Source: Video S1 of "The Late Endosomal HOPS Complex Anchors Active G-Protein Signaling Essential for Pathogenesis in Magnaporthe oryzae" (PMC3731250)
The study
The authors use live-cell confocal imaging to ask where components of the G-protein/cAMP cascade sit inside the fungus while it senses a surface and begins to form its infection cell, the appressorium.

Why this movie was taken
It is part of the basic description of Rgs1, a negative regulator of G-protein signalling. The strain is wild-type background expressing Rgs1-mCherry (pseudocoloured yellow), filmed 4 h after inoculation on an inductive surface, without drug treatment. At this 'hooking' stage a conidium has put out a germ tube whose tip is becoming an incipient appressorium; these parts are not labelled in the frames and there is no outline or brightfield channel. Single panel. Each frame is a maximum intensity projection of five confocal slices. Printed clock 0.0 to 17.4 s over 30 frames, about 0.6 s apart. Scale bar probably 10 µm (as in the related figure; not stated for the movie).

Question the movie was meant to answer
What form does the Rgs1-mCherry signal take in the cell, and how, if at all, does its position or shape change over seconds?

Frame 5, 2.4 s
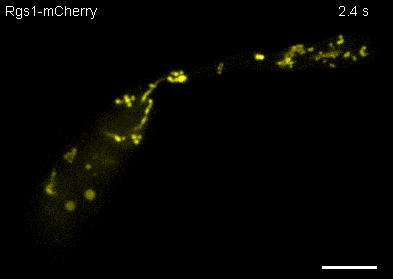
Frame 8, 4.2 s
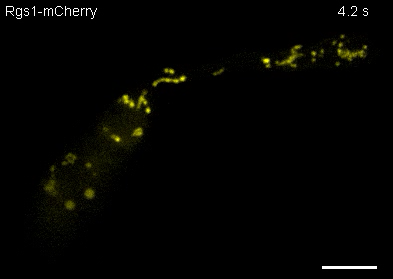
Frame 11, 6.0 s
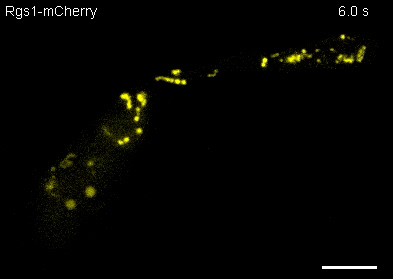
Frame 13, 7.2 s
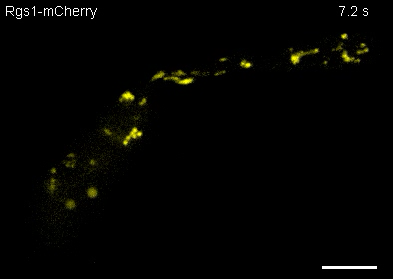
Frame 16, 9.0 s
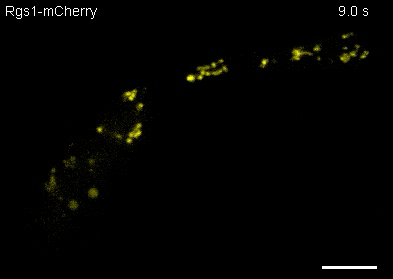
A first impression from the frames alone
A single Rgs1 body leaves a fixed spot twice, in opposite directions, and comes back each time. Seen: a bright body sits within about 1 µm from 1.8 to 6.0 s. It is about 3 µm nearer the conidium at 6.6-7.2 s and back near its old place by 8.4-9.0 s. It then jumps about 2.7 µm hookward at 9.6 s, returns over 1.2 s, and stays within about 1 µm of 10.8 s's position to the end, slightly hookward of the first spot. Both returns seem to slow as they approach the spot. The notes treated these as separate pauses, runs and a possible tether; the shared return position is the new point. Free motor runs need not end where they began. Inference: an elastic tether, a docking site (nucleus, future septum, microtubule organising site or membrane contact), or a thin unresolved tubule pulling it back. Identity across the jumps is assumed because no similar body lies nearby.

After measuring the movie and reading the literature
Endosome wanders twice, returns near one place
In one rice blast germ tube, one bright Rgs1-carrying spot appears to make two short trips in opposite directions and each time to come back within about 1 micrometre of the same place, but two returns of one spot cannot show whether anything holds it there or whether motors simply reversed.

The tests that would decide this could not be run: there is no marker for microtubules, nucleus, ER or septum, no faster movie, and no second body that makes excursions. What follows is 2 of 2 excursions by 1 body in 1 germ tube.

Late endosomes carrying Rgs1 move both ways along the germ tube on microtubules, as the paper shows. The question is whether one treats a particular place as home.

A compact bright body sits just conidium-side of the basal cluster from frame 4 to 11 with an axial SD of 0.39 µm. In one 0.6 s step it moves 3.7 µm toward the conidium, waits, and is back by frames 15-16. It then steps 2.7 µm hookward, comes back over two frames and stays, with the same scatter. The whole conidium creeps 0.7 µm hookward meanwhile. Subtracting that cuts the offset between the two stays from 1.03 to 0.28 µm, but leaves the first return 0.56 µm short. The jumps are not stage motion.

Three results go against the first reader. The returns do not both slow near the spot: the first starts with its slowest early step, and the second does not decelerate before reversing. Displacement does not predict return speed beyond chance. On simulated springs the same test finds relaxation times of 0.3 to 0.6 s in 86-100% of runs, but fails at 1.2 s or more, so only a fast tether is disfavoured. And identity is assumed: at the second jump the basal cluster lies nearer to the new position than the body's old place did. Its brightness drop there is unexceptional, matched or exceeded in 6 of 25 steps. One body is more likely than a swap, not shown.

Is the return more than chance? Shuffled steps reproduce it in 0.8% of trials, sign flips in 6%, random landing in about 2%. These are after-the-fact tests on two events; they keep a preferred site possible without establishing one.

The best explanation is ordinary: runs, pauses and reversals in a short stretch between clusters. Such reversals need no regulator in vitro, and corralled endosome motion under 5 µm is a named class in Ustilago hyphae, the nearest known result. A docking or contact site, with precedent at mammalian ER contacts, is the main rival. Only the two-sided return to one place is left as new.

Video S2 is too slow to test it. The paper's figures show neither excursion: Fig 1B skips those seconds, and Figs 2, 4, 5, 7, S1, S8 and S9 hold no track.

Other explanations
1. Local docking or corral site (ER contact, nucleus, microtubule end or overlap), about 20%. For: after drift correction the two stays differ by 0.28 µm; the chance tests above lean this way. Against: n = 1 body, 2 events, no marker; the body creeps +0.18 µm/s in the first stay and -0.15 µm/s late in the second, before drift correction.
2. Elastic tether or thin tubule, about 7%. For: the compartment is tubulo-vesicular; a faint trail lies behind the body in frame 30. Against: displacement versus next step r = -0.38 raw (p 0.38) and -0.42 drift-corrected (p 0.24). The same test on a simulated spring found it in 100% of runs at relaxation time 0.3 s and 86% at 0.6 s, but only 11% at 1.2 s and 0% at 2.4 s. A fast spring is disfavoured; a slow one is not testable this way. Return 1 recovers 9% in its first step, below the simulated 5-95% range for 0.3-1.2 s, but inside it for 2.4 s; return 2 recovers 31%, compatible with 1.2 or 2.4 s. No line joins body and spot in frames 12-13.
3. Different bodies in turn, chiefly at f16-17, about 13%. For: the basal cluster is nearer than the old place; basal signal falls (178 to 146) and the proximal cluster gains a bright lobe. Against: one compact body before and after; its brightness change is not exceptional (6 of 25 steps as large).
4. Bulk flow or stage motion: rejected for the jumps. Conidium shift at most 1 px per frame; step correlations with neighbours -0.28 to 0.47, the highest (proximal cluster) leaving room for some shared motion.

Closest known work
Nearest: PMC5415202 (opened). Ustilago hyphae; endosomal signals scored as processive (>5 µm), corralled (<5 µm) or static, Rab7 mostly static. Same: short-range endosome motion in a fungal tube; both excursions here (3.7 and 2.7 µm) fit "corralled". Left as new: only the repeated return to one position from both sides, in 1 body.
PMC8316374 (opened): SNX19 tethers mammalian endolysosomes to ER through PI3P and restricts their motion. Same: a mechanism for confinement. Differs: human cells; no return after excursions in the passages read.
PMC10662051 (opened): dynein/kinesin-3 vesicles run, pause and reverse without regulators. Same: motion pattern. Differs: in vitro, no home position.
PMC4148197 (opened): review of bidirectional fungal early-endosome motion, including turns by hopping between antipolar microtubules. Differs: early endosomes.
PMC3731250 (source, opened): bidirectional Rgs1 motion without this detail.

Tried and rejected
Stage or cell motion as cause of the jumps (rejected). Duplicate frames (none). Fast spring recoil (disfavoured, with a simulated positive control; slow spring undetectable). Mass balance and brightness share to settle the f16-17 link (ambiguous). A second body as a repeat (the rod stays put). Video S2 as a repeat (too slow). First vacuole tracker lost its targets and was discarded; in the second, one of two tracks switched spot at f3, but its later drift agrees with block matching. One script failed on a library argument. Searches for repeated return to one site found no direct match.

